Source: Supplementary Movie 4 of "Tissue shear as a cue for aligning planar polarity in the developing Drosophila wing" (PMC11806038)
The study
The authors image the wing epithelium of living Drosophila pupae, change the mechanical stress in the tissue, and examine cell movement and the planar polarity protein Frizzled (Fz).

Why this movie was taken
It is the severed-wing condition, in which the wing blade was physically detached from the hinge at 20 h after pupal formation (hAPF). Intact wings are filmed separately. White/grey signal is Fz::sfGFP, a fluorescent Frizzled fusion located at cell junctions, so it also shows cell outlines. Coloured dots mark tracked cells, coloured by their row along the image y-axis; coloured lines are their trajectories. Colours do not report protein level. Left panel: 28:00 to 29:30 hAPF; right panel: 32:00 to 33:30 hAPF. The printed clock is hours:minutes; 7 frames, about 15 min apart. The region is in the proximal wing blade. By the paper's convention, proximal is left and anterior is at the bottom. No scale bar is shown.

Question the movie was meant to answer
In a severed wing, in which direction and how far do cells move at each of the two ages, and how does movement compare between rows?

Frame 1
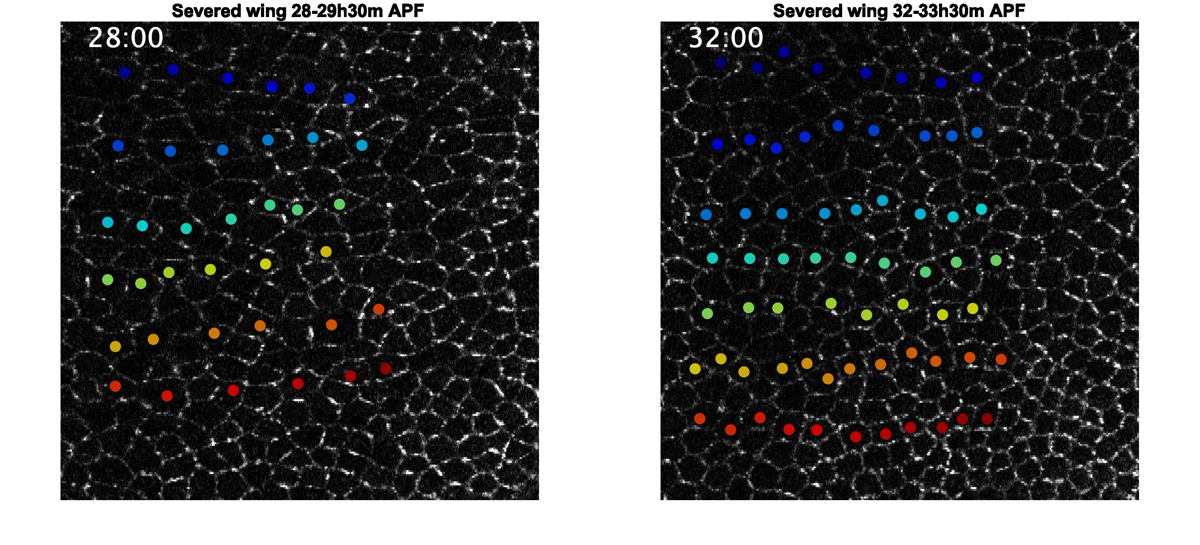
The pupal wing blade is an epithelial sheet whose cells are held together by adherens junctions, with actomyosin pulling on them. In intact wings, other work shows that the contracting hinge pulls on the blade while the apical matrix protein Dumpy anchors its margin to the cuticle (PMC4574473). The resulting proximal-distal tension drives cell flow, elongation and neighbour exchange, and helps align planar polarity. In that polarity system, Frizzled normally gathers at distal cell edges, bridged by Flamingo to Van Gogh and Prickle on the next cell. Cutting the hinge away at 20 hAPF should remove its pull, so any later movement must come from forces within the blade or its remaining attachments.

Eight hours after severing, the sheet is continuous, and Fz::sfGFP sits in uneven, punctate stretches of junction, so Frizzled is already clustered; one frame cannot show which cell's edge holds it. At 28 h, proximal-posterior cells have broad apices, many stretched along the proximal-distal axis, while distal-anterior cells are smaller and rounder. At 32 h, cells are rounder overall (typical aspect ratio about 1.3, against 1.4 at 28 h); anterior cells are smaller, but posterior cells are about as broad as at 28 h. Later relaxation of cell shape would fit, although a different wing or region could contribute. The tracked rows run roughly proximal-distal and carry no trajectories yet, so movement cannot be judged.

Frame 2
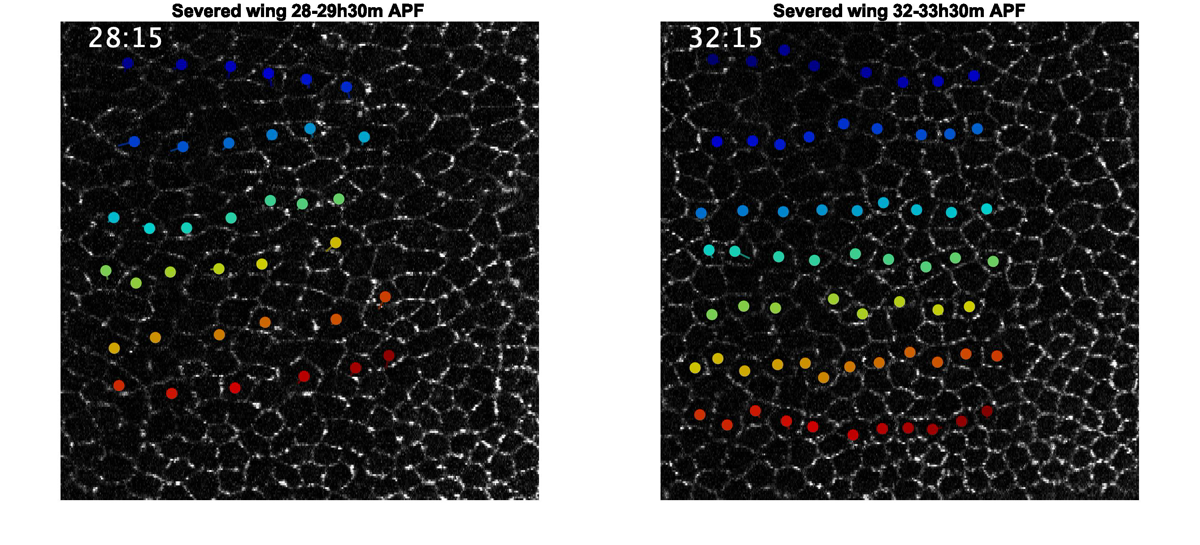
At 28 h the severed blade still moves, but without a strong flow along its proximal-distal axis. Most tracked cells shift posteriorly by well under one cell diameter, and the sheet does not move as one block. The posterior-most row and the distal ends of the anterior rows move most, while the middle row and the proximal ends of the anterior rows barely move. Two proximal cells in the second row from the posterior edge step distally instead. These differences suggest slight local deformation, probably from tension still held in the blade or its margin attachments; whole-wing drift could add a shared shift but not the differences between rows.

At 32 h cells are nearly stationary, with small posterior and slightly proximal shifts. One proximal mid-row cell jumps proximally while its neighbours stay put, so apical reshaping or a tracking error is likelier than flow. Fz::sfGFP remains in junctional puncta with no clear redistribution. One 15-min step cannot establish a sustained direction.

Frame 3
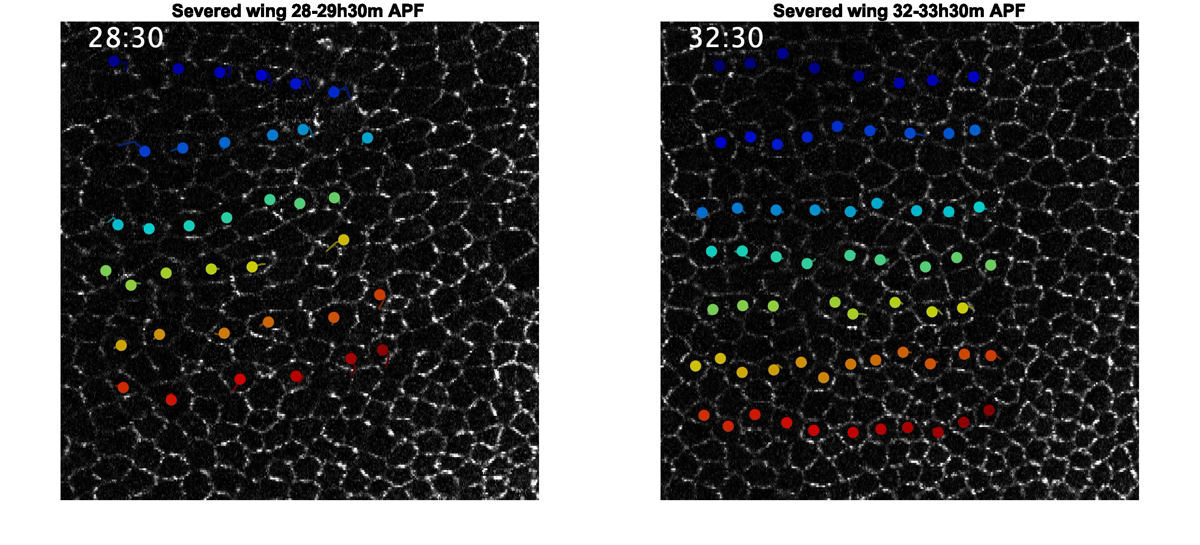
The severed 28 h blade still does not flow steadily. The slight posterior drift I described has not continued: trajectories in the posterior-most row hook, and nearly all its cells now step proximally, most of them slightly anteriorly too, by up to nearly half a cell diameter. The slip is not confined to that row: in the anterior half, most cells of the third row from the anterior side and the distal cells of the two most anterior rows also step proximally, by up to about a third of a diameter. Against this, several proximal cells of the two most anterior rows step distally, as do the proximal cell of the second posterior row and the distal-most cell of the third anterior row, while much of the third posterior row barely moves. The sheet is therefore slipping weakly proximally in places while deforming locally, and the two anterior rows shorten slightly along the proximal-distal axis. That would fit local cell contraction or rounding without the hinge's sustained pull, though tracking error could account for the smallest steps.

At 32 h, many cells, mainly distal ones in the posterior and middle rows, shift slightly proximally, while the anterior-most row is almost still. The mid-row cell that jumped proximally has partly returned, again arguing against flow. Frizzled shows no clear redistribution.

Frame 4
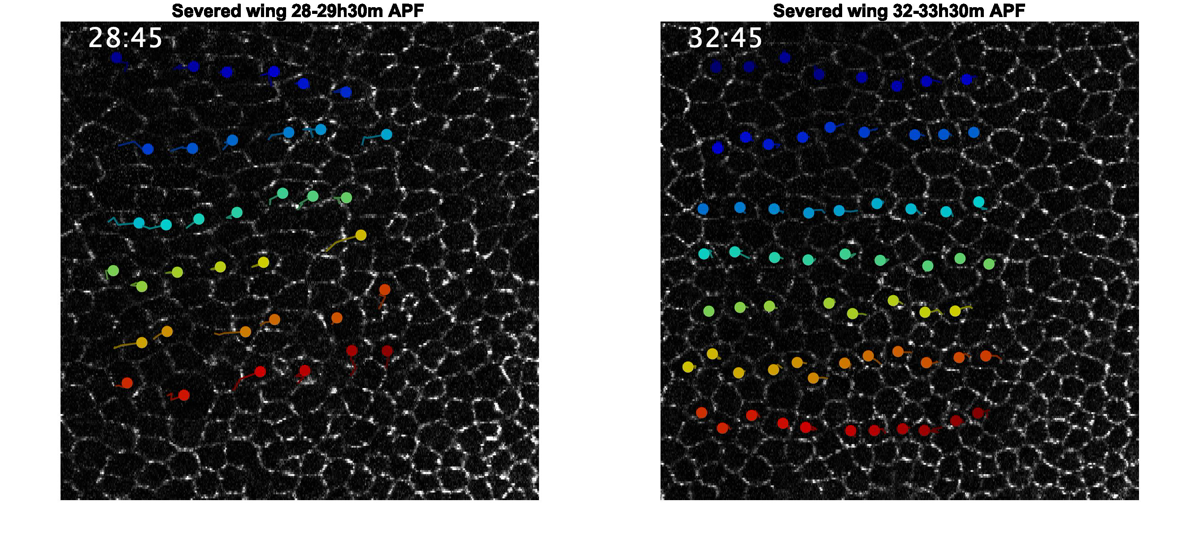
The severed 28 h blade now moves distally in every tracked row, its first broadly shared step. Cells typically advance about a third of a cell diameter, the fastest about 0.7, reversing the weaker proximal slip of the interval before. A proximal pull from the hinge cannot explain this direction; slow drawing-in toward the distal tissue or its cuticle anchorage is possible, as is whole-wing drift, since most of this step is common to all rows. Drift would not explain the unequal steps. In the two posterior-most rows, distal cells outpace the proximal-most ones, so these rows lengthen slightly, whereas in the second row from the anterior edge proximal cells advance and distal ones lag, continuing the local shortening. The anterior-most row keeps its span, so my suggestion that both anterior rows are shortening is weakened.

At 32 h, displacement is smaller and mostly proximal, up to roughly a third of a cell in most places, with some cells nearly still. Frizzled puncta remain junctional, with no clear repolarization.

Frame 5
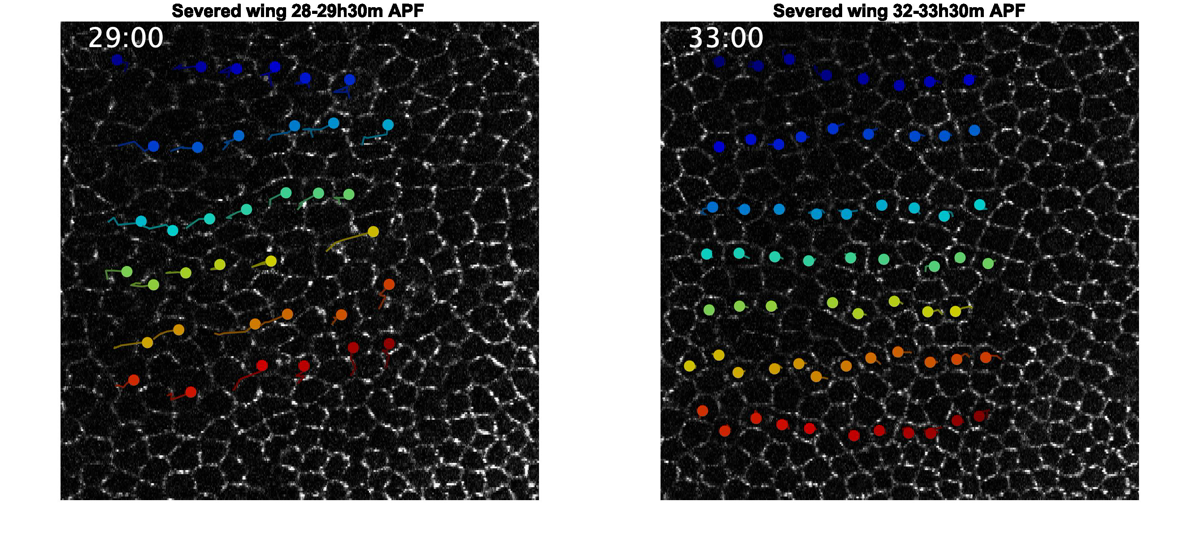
The severed 28 h blade keeps moving distally for a second interval, though at about half the previous pace, so last step's shift was not a single jolt. Most tracked cells advance again, by up to about 0.4 of a cell diameter, and the farthest-travelled cells in the anterior half have now gone about one and a half cell diameters from their start. With the hinge pull gone, the proximal tissue is probably being drawn toward distal tissue or anchorage that still holds tension, although whole-wing drift may contribute. The sheet still deforms: distal cells of the two posterior rows also shift posteriorly, while in the anterior-most row proximal cells advance and distal ones mostly shift posteriorly, slightly shortening that row. The lengthening I noted in the second posterior row does not persist.

At 32 h, most cells step slightly distally, more clearly in the posterior rows, partly undoing their proximal shift. This looks like small fluctuation in a mechanically quieter sheet. Frizzled shows no clear redistribution at either age.

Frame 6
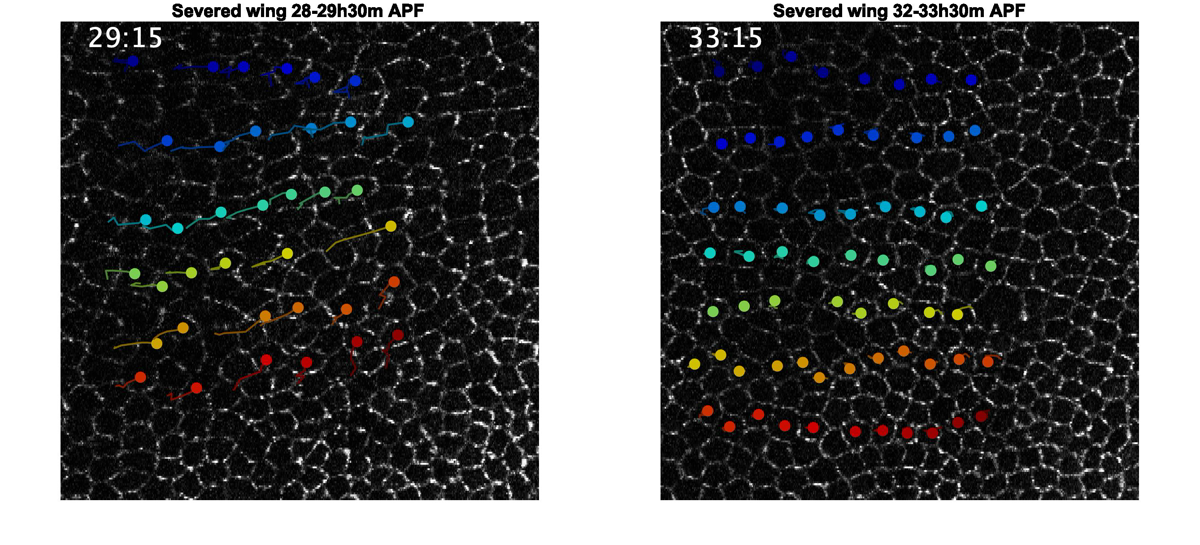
The severed 28 h blade advances distally for a third interval, in every tracked row, so this is now a sustained flow rather than jitter. Its tracked cells step farthest in the second row from the posterior edge, by about half a cell diameter, although the junctions around them shift nearer a third to 0.4, so part of that lead may be tracking. The two anterior-most rows lag, mostly moving under a third, and keep veering posteriorly. The farthest-travelled cell, in the middle, is now more than two diameters from its start. Whole-wing drift could supply a common distal step, but not the anterior rows' lag. The posterior-most row shortens as its proximal cells catch up, while the next row lengthens slightly, so its length is fluctuating rather than changing steadily. Tissue freed from the hinge is probably being drawn toward a distal anchorage still under tension, though the frames do not show the force.

At 32 h, most cells creep distally by roughly a tenth of a diameter, with a few mid-row exceptions, leaving net movement small. Frizzled remains junctional without clear repolarization at either age.

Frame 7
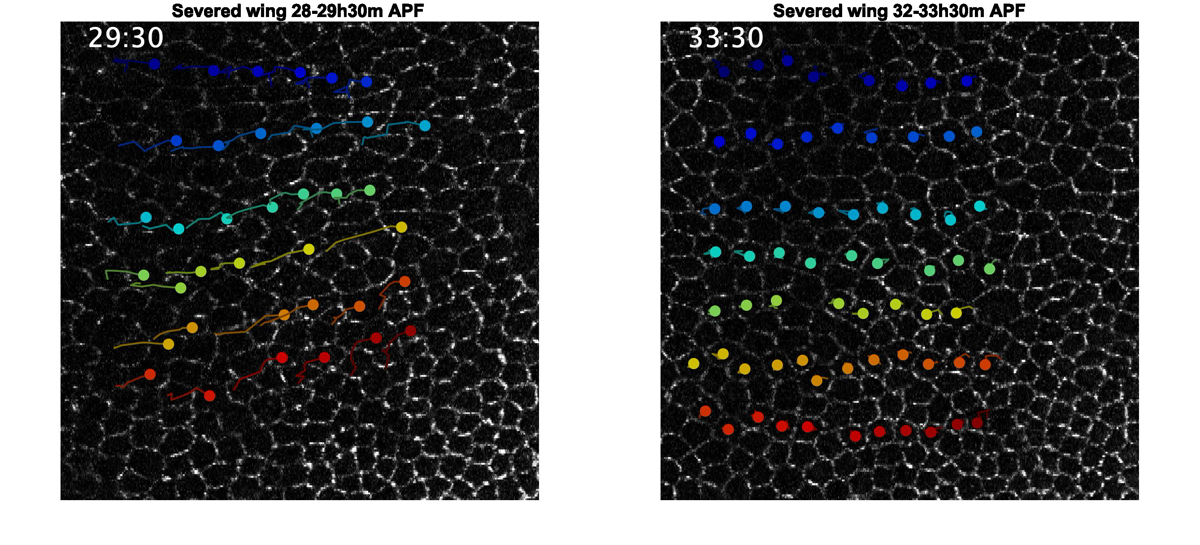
The severed 28 h blade flows distally for a fourth interval, but where it moves has changed. All three anterior rows now advance along their whole length, by about 0.3 to 0.7 of a cell diameter, and their posterior veer has mostly faded. Most of the posterior-most row advances about as fast and shortens, as its proximal end gains on its distal end. The proximal cells of the third row from the posterior side and parts of the second row nearly stall while their distal ends advance, so both rows stretch. No row therefore leads consistently, which suggests uneven release of tension or local resistance rather than a fixed gradient. Over 90 min, cells typically move about 1.3 average cell diameters distally, and the farthest-travelled about 2.5. A distal pull by anchored tissue after loss of the hinge remains my best guess; in other laser-severed wings the blade shrinks (PMC4574473), which would draw its freed proximal end distally, and drift could add to it.

At 32 h, the distal creep has not continued: steps are small and mixed, slightly proximal in the anterior-most row. Each row's average net movement is under a quarter of a diameter, but distal cells of the three anterior rows end roughly a third to half a diameter proximal. The sheet may be near mechanical balance by then. Frizzled stays junctional, with no visible repolarization.

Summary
The pupal wing blade is a sheet of cells coupled by adherens junctions, so a force at one place moves and reshapes cells elsewhere. In intact wings, other work shows that hinge contraction against Dumpy-anchored margins creates proximal-distal tension (PMC4574473). Here the hinge pull was removed at 20 h.

At 28:00-28:30 the severed blade moved unevenly, with small, partly reversing steps. From 28:30 to 29:30 it flowed distally over four intervals. Most of the displacement is common to all tracked cells, so whole-wing drift could supply much of it, but cells also slid and deformed relative to their neighbours, which drift cannot explain. Eight hours after severing, simple elastic recoil should be over; slow relaxation toward distal anchorage, or active contraction of a blade that is known to shrink after laser severing (PMC4574473), is more likely, but the frames show no forces.

From 32:00 to 33:30 cells made small, reversing steps, partly shared across the field, with little net movement, as in a sheet near mechanical balance. The 29:30-32:00 gap was not filmed, so when movement subsided is unknown. Frizzled stayed in junctional puncta at both ages without visible repolarization.

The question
At 28 h, cells in all six tracked rows move distally, typically about 1.3 average cell diameters in 90 min (roughly 0.8 to 2.6). The posterior-most row travels least. By the tracked dots the second row from the posterior side travels farthest on average, but junctions move as far in the third row from the anterior side, so the ranking of the middle rows is uncertain and the leading row changes between intervals. The farthest single cell is distal, in the third row from the anterior side. Distal cells of the anterior rows also shift posteriorly by up to about 1.3 diameters.

At 32 h, net displacement is mostly below a third of a diameter in all seven rows. There is no common flow, only a slight proximal bias in the three anterior rows, reaching about half a diameter at their distal ends.

In the separately filmed intact proximal wing, cells flow proximally at both ages, by about 2.5 diameters in 90 min at 28 h and 1.4 at 32 h. Severing therefore goes with a reversed flow at 28 h and near-standstill at 32 h.

The movie answers direction, relative distance and the main row differences clearly for this region (28:45-29:30; compare 32:00 with 33:30). Absolute distance is unanswered without a scale bar, and one severed wing per age cannot exclude drift.

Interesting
1. At 28 h the anterior rows' distal ends rise posteriorly more than the posterior rows' do, so the tracked region narrows slightly there. This could be local convergence. Rigid rotation of the loose blade is unlikely to explain it alone, because the posterior rows do not fall behind the anterior ones along the proximal-distal axis as rotation would require. Moderately sure of the movement, unsure of the cause. Map strain and neighbour exchanges after subtracting translation.

2. Distal flow starts only after about 30 min of irregular movement. It could reflect pulsed contraction or intermittent slipping of an attachment, or drift of the mounted pupa. Low confidence from one wing. Film more wings faster with a myosin reporter and fixed cuticle landmarks, and laser-cut the distal attachments.

3. Smaller, rounder distal-anterior cells carry denser, often brighter Frizzled puncta than the broad proximal-posterior cells, about equally at both ages. Smaller perimeters might concentrate junctional Frizzled, or focus may differ across the curved tissue. Fairly sure of the pattern, unsure of its meaning. Normalize Frizzled to E-cadherin in image stacks and measure polarity per cell against area.

